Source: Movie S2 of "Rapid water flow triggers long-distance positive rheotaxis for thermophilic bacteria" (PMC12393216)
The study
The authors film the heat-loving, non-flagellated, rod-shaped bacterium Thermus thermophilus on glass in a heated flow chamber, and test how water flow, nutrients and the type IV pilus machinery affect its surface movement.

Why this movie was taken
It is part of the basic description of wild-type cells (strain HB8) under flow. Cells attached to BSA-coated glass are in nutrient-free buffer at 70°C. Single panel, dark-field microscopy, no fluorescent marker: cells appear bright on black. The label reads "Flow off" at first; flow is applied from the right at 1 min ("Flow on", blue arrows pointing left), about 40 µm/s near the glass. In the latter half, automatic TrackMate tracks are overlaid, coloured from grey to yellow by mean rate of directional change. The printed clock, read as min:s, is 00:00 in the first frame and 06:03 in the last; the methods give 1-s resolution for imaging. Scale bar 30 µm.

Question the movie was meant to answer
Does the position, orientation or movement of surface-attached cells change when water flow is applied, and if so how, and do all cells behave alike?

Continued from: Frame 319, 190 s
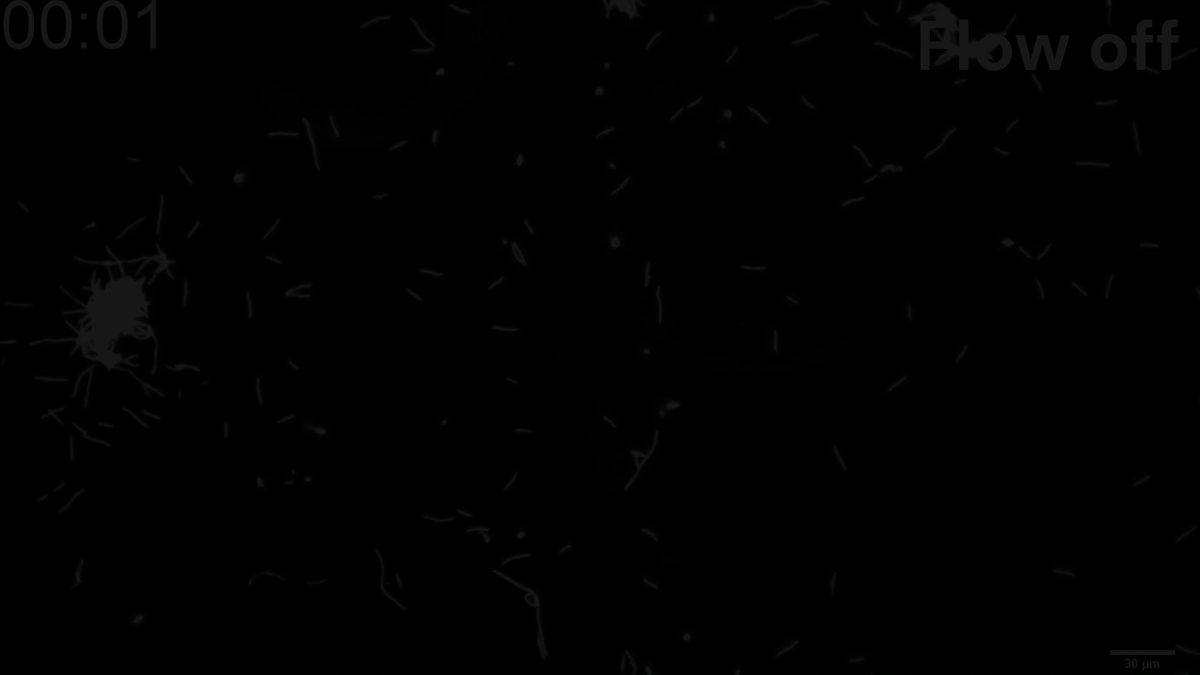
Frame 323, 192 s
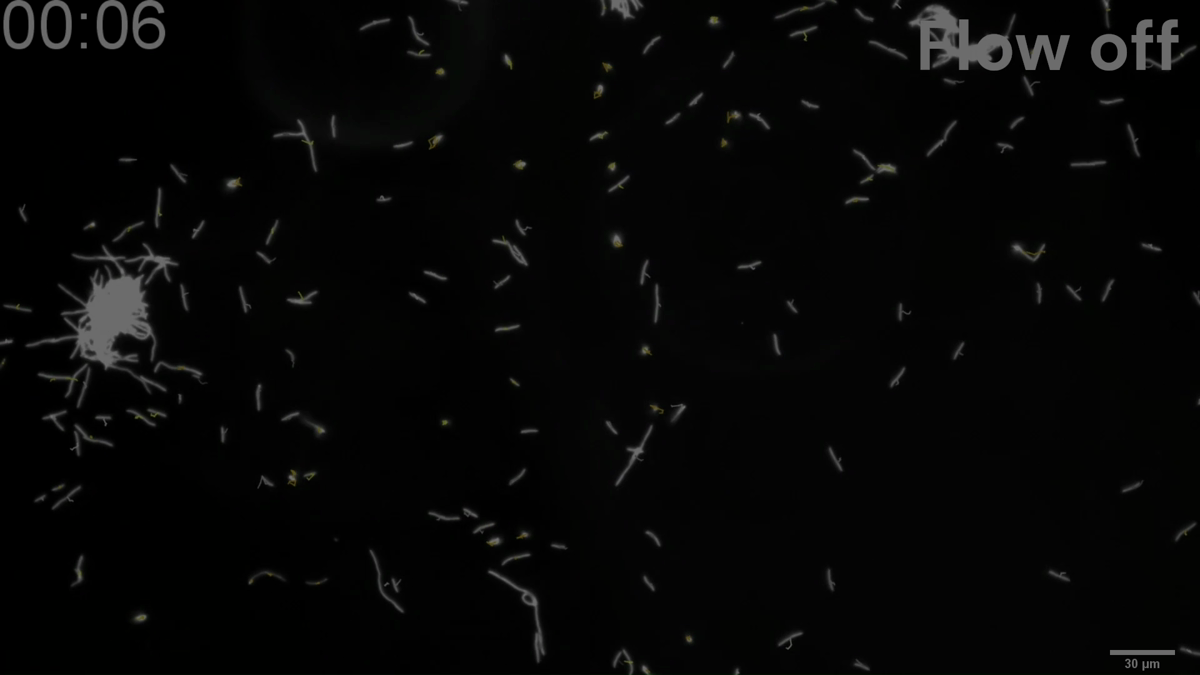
Tracking picks up the cells' first steps in still buffer, and these have no common direction, as expected when each cell is pulled by its own pili without a drag cue. Between 00:01 and 00:06 the traces stay within a few micrometres and point many ways. Contacts already change: beyond the large clump, a long rod's upper end and its crosswise neighbour close a small gap and touch, while a V-shaped pair nearer the clump slides into a crossing, probably by ordinary twitching. The clump itself holds together.

Compact, upright or tilted cells tend to carry the high turning rates, whereas many flat rods score lower. A cell on one pole may be tugged by pili in several directions, while a flat rod held near both ends is steadier, though wobble of a small spot could raise the score. TrackMate usually averages turning over a whole track, so these values may include later movement and cannot yet define a pre-flow state.

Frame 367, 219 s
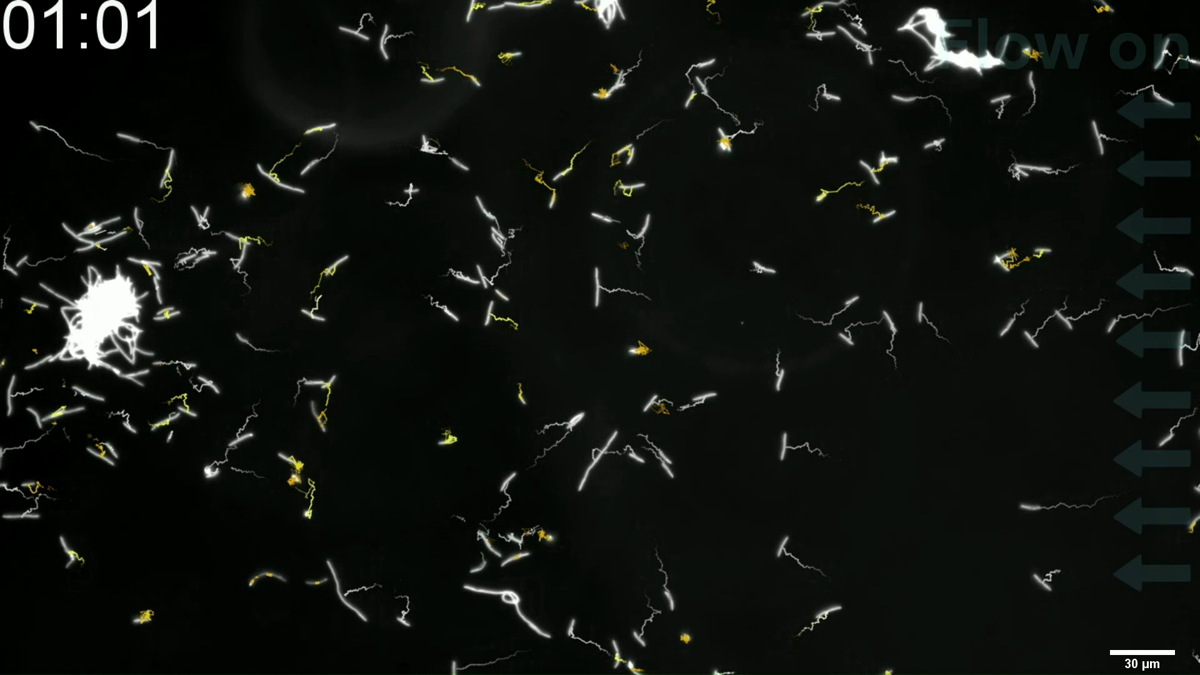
The cells crawl far in nominally still buffer, and many flat rods move sideways, trailing winding, low-turning tracks almost at right angles to their long axis. Two crosswise rods near mid-field travel about 25 µm this way, at roughly 0.5 µm/s. Flat rods as a group move nearly as much across their axis as along it, so their pull is not simply lengthwise. Pili from both poles probably grip the same side together.

That explains sideways travel but not its shared direction. Crosswise rods go toward what will be downstream about six times as often as the other way, and the long diagonal rod also shifts about 16 µm that way, while several cells hold still, so this is not stage drift. A weak residual current probably biases them, although one rod crawls about 35 µm obliquely upstream. Later downstream slipping therefore need not start with the applied flow.

Compact cells, probably on one pole, leave knotted, high-turning tracks with little net gain, as if tugged in changing directions. The stationary curved cell also scores fairly high, which shows how wobble inflates turning. At 01:01 flow has only just begun.

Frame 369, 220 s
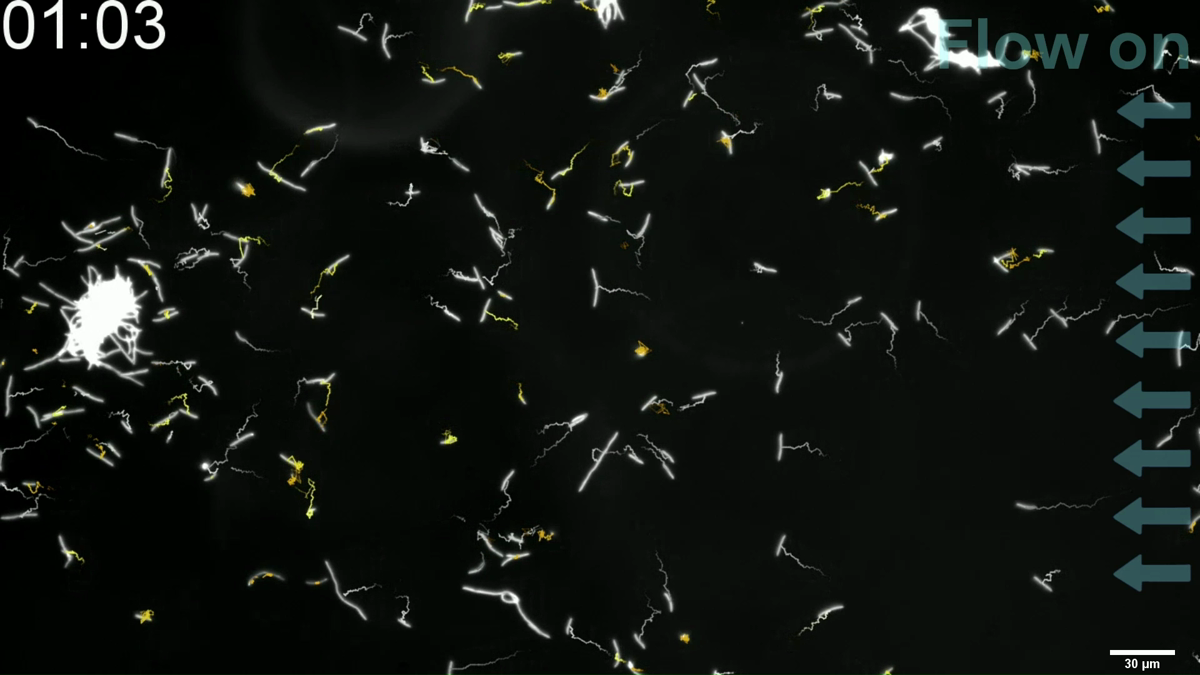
Flow has barely begun, and the flat rods still largely continue the movement they had in still buffer. Several crosswise rods in the upstream half advance about 1-2 µm downstream by 01:03, but their tracks already trailed upstream behind them. The lengthwise rod at the front of one of the longest tracks makes a similar step, only slightly faster than its earlier pace. Existing pilus-driven movement and a weak residual current could produce most of these shifts. The long diagonal rod, looped filament, curved cell and large clump hardly move, so drag has not yet overcome their attachments.

Posture changes more clearly. Two cells between mid-field and the upstream clump become compact, brighter spots, probably tipping up onto one pole. Pilus retraction or release at the other pole could do this, as could drag, but cells also changed posture before flow, so two examples do not establish a cause.

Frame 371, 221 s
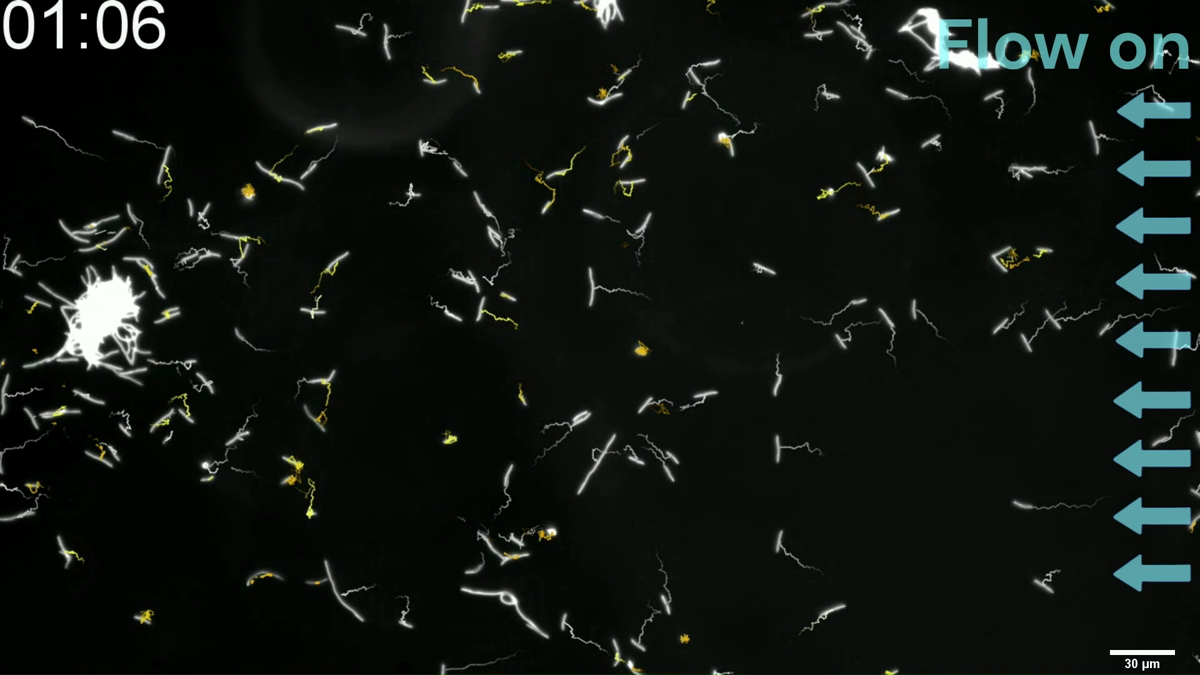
Six seconds or so into flow, the flat rods are still being carried by much the same forces as before, with at most a modest extra push from drag. Most upstream rods step about 1-3 µm further along their existing downstream paths without swinging into line. One short oblique rod covers roughly 3 µm in three seconds, about double its average pace in still buffer, so drag may be adding to its pili's pull. A rod at the upstream edge instead continues its pre-flow course slightly against the current, while the large clump holds its place.

Two cells, one near mid-field and one beside the looped filament, brighten into compact spots. Both already carried knotted, high-turning tracks, so they were probably loosely held or tilted before flow and are now standing more steeply. The reverse also occurs: the V-shaped pair upstream loses its bright vertex and opens wider, probably as a raised pole comes down. Posture therefore still changes both ways, with no uniform response yet.

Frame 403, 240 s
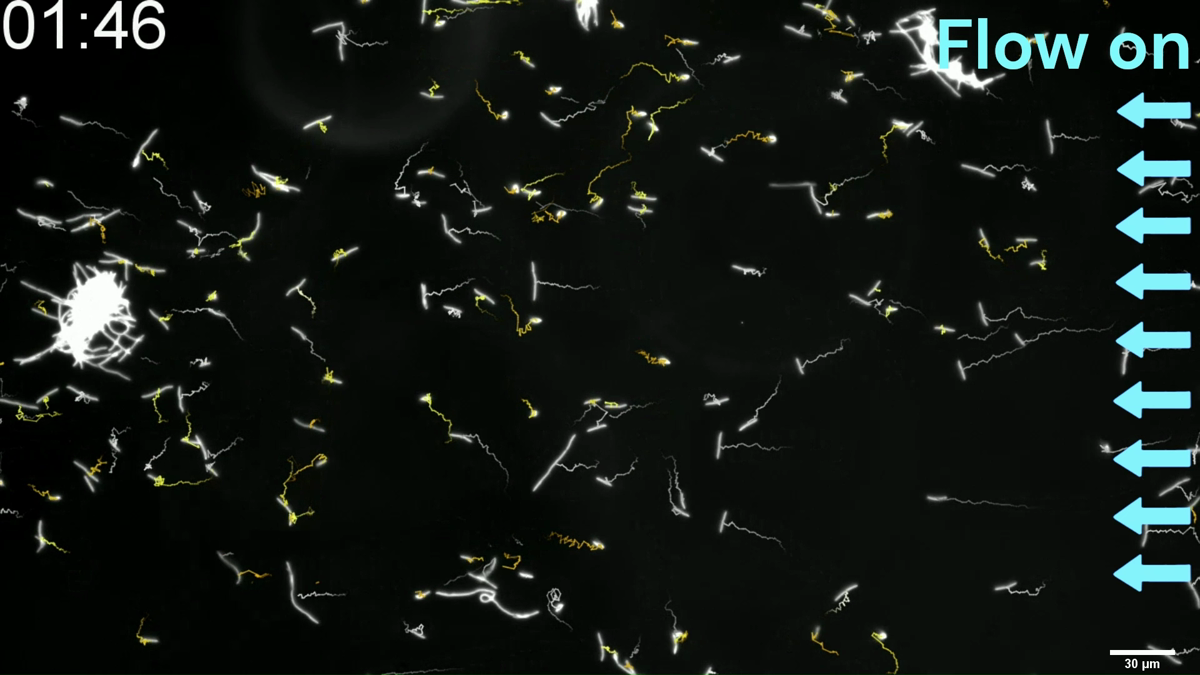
The population now splits visibly: many compact cells become brighter and more numerous, mainly after about 01:30, and some advance against the current. The clearest, between mid-field and the looped filament, gains about 24 µm upstream in 40 s; another higher up gains about 20 µm. Drag opposes this movement, so pili reaching upstream and retracting are probably doing the work.

Their tracks zigzag and score high for turning, contradicting my expectation of straighter upstream runs. The body probably swings as individual pili catch, pull and let go. Not every compact cell heads upstream: one travels about 20 µm, mostly across the flow.

Flat crosswise rods continue smoothly downstream, several covering about 25 µm at 0.6-0.7 µm/s. Rods followed from still buffer now slip faster, the median roughly doubling from 0.12 to 0.26 µm/s, so drag adds a real push, though sideways pilus pulling may still contribute. Posture can switch mid-path: one flow-aligned rod upstream becomes compact around 01:38, and its smooth track gives way to a new, higher-turning one. The V-shaped pair has separated.

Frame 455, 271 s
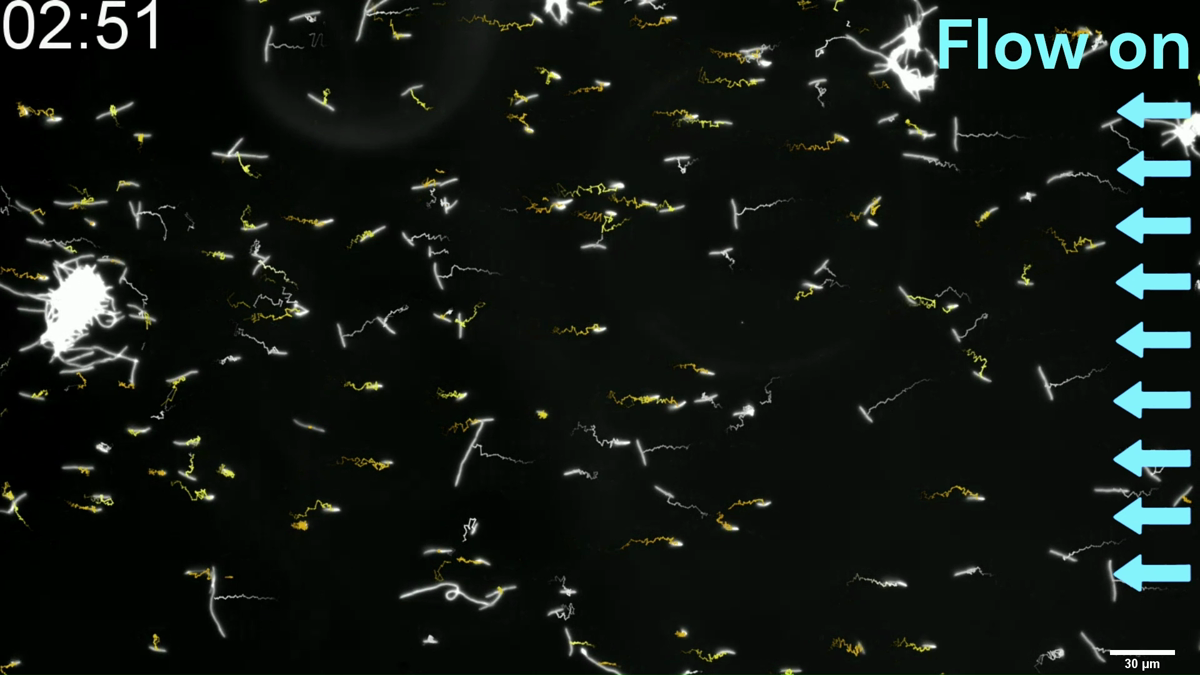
Flow has now given many attached cells a shared upstream course. At 01:46 the tracks of compact cells still wandered in many directions, but from about 02:08 more of them run along the flow axis, and by 02:51 dozens of short, flow-aligned or tilted cells sit at the upstream ends of their traces. One upstream of the large clump gains roughly 20 µm in 40 s. Probably drag first swings each body around its held pole, then pili there repeatedly grip and retract into the current.

These tracks zigzag locally, so turning scores stay high, yet their net paths are fairly straight. My expectation of straighter upstream runs was therefore wrong only at the step-by-step scale.

Crosswise rods keep slipping smoothly, one by about 45 µm at 0.7 µm/s, with little rotation. Attachment near both poles could prevent the pivot, with drag and sideways pulling both moving them downstream. The long diagonal rod follows at a similar pace, while the stuck flat cell remains fixed despite its high turning score.

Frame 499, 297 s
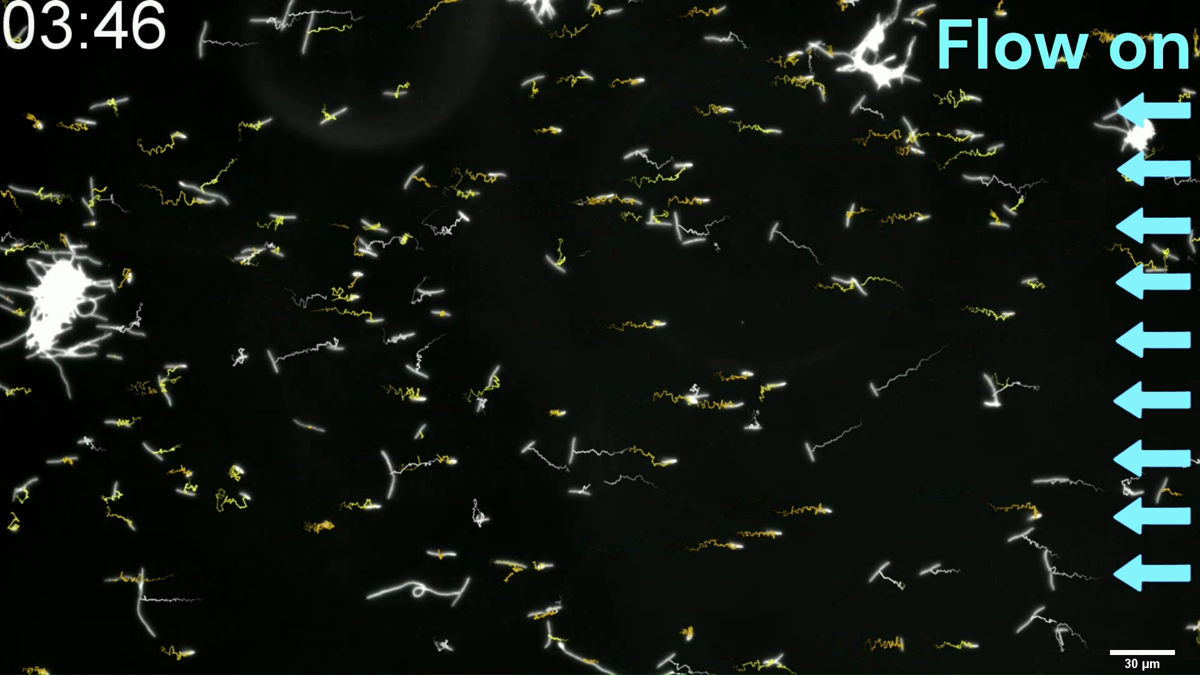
The split has settled into steady two-way traffic, with neighbours in the same water moving in opposite directions. Upstream of the large clump, a crosswise rod slips about 31 µm downstream, while a short, flow-aligned cell meets it around 03:18 and appears to pass it, gaining roughly 20 µm upstream. Local differences in current cannot explain that pair; the way each cell is attached probably can. Several compact or flow-aligned cells between mid-field and the lower edge keep advancing about 25-29 µm, near 0.5 µm/s, so pili at the upstream pole probably keep catching and retracting for the whole minute.

Other crosswise rods slip about 30 µm with little turning, as if both ends hold similarly. The long diagonal rod instead swings close to crosswise as it slips, suggesting uneven grip. Some compact cells, including one below the large clump, only wander locally, so standing up does not guarantee upstream progress. The stuck flat cell stays fixed.

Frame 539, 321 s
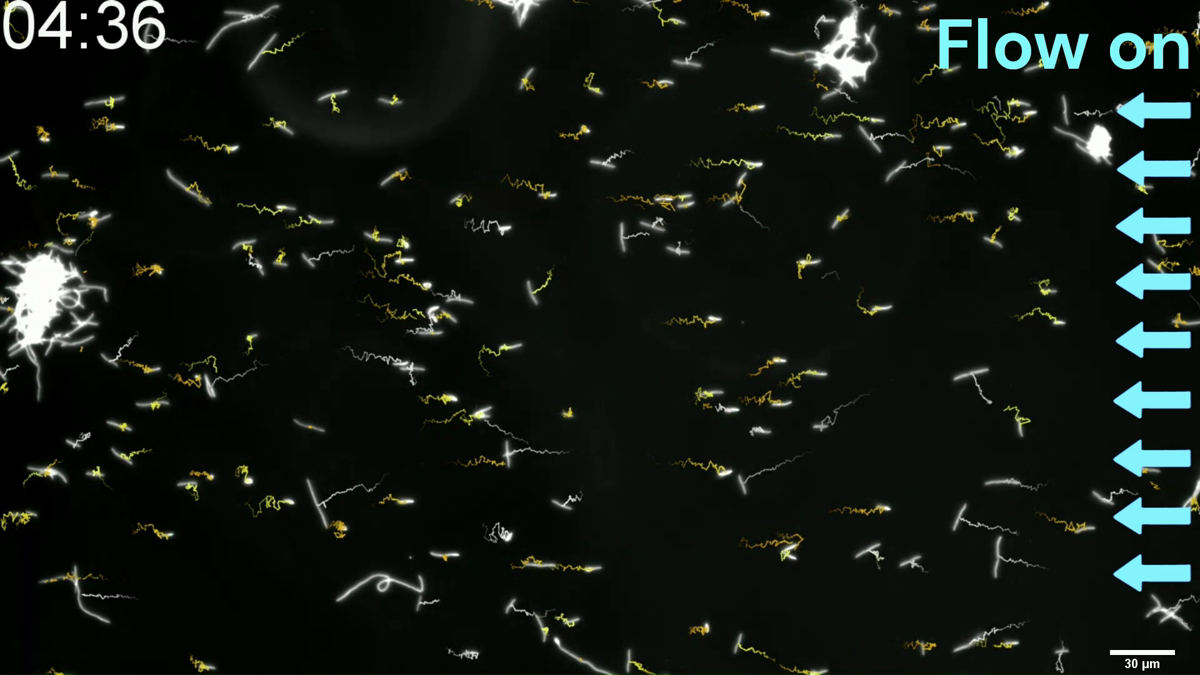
The two-way traffic continues at about the same pace, and one cell now changes sides. Upstream of the large clump, a flow-aligned rod climbs about 13 µm, then between 04:11 and 04:16 swings about its upstream end to lie crosswise and stops gaining ground. Probably pili at its downstream pole let go or the other pole caught afresh. A crosswise rod slipping about 25-30 µm downstream reaches it by about 04:25; they touch, close side by side and slip on together. A compact cell that has climbed about 13 µm meets this pair.

Contacts also break. A short cell lying end to end with a long flat rod separates by about 04:11 and crawls some 20 µm upstream, near 0.8 µm/s, while the rod swings steeper and shifts slightly downstream. Pilus pulling could separate two adhering cells, although late division is possible.

Elsewhere, aligned cells still gain about 27-36 µm. The long, formerly diagonal rod slips about 33 µm and leans over after 04:18, as its lower end reaches a compact cell. That neighbour may snag it, though uneven pilus grip would also explain the turn. The clumps and looped filament slip about 7-17 µm; the stuck cell stays put.

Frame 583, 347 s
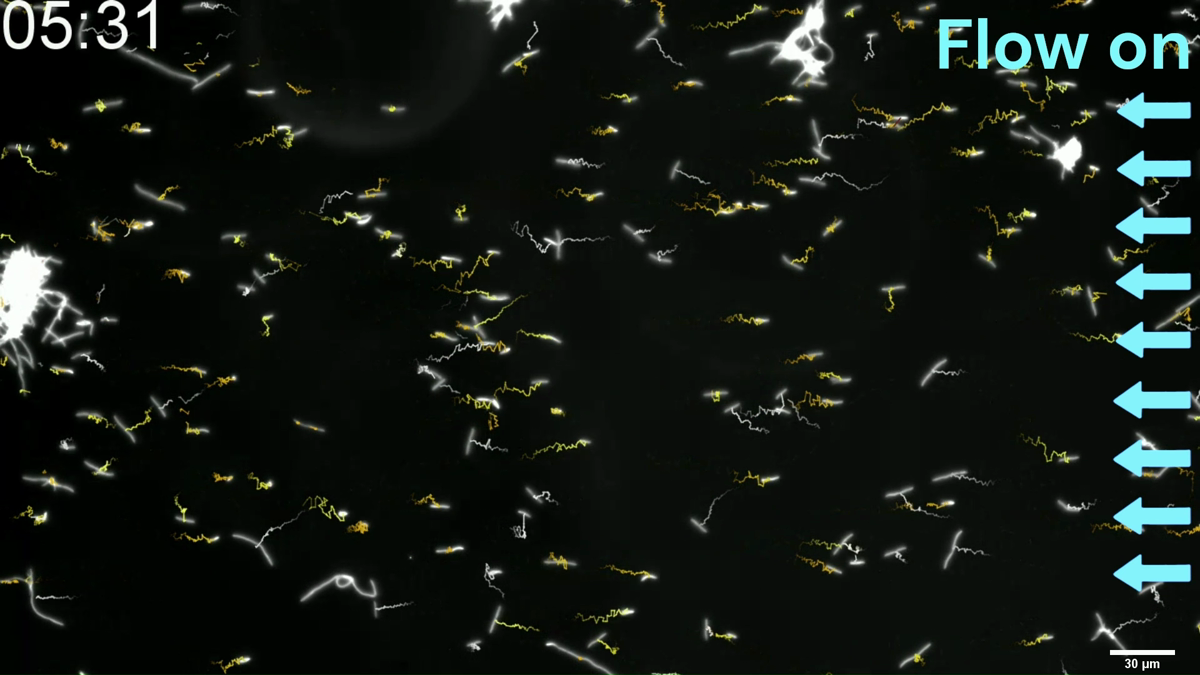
The opposing movers that met do not block each other for long. The compact cell that reached the crosswise pair upstream of the large clump gets past by about 05:03 and keeps gaining ground, so hindrance, if any, was brief. The pair itself comes apart: the two rods, which had closed side by side half a minute earlier, slide into an end-to-end line by 05:13 and split by 05:23. These are the touching rods seen parting in the first showing; the one that turns along the flow starts upstream, while the oblique one slips downstream. Their contact was therefore temporary adhesion, not a division.

Another compact cell crosses the long rod that had leaned over, gaining roughly 25 µm upstream. The rod slips on about 30 µm, leaving its supposed snag behind, and by 05:31 it bends near its middle, one half along the flow and the other diagonal. It may be two joined cells whose halves grip unequally.

Elsewhere, aligned cells still climb about 20 µm, while the clumps and looped filament slip 11-17 µm. Attachment probably still sets each cell's direction.

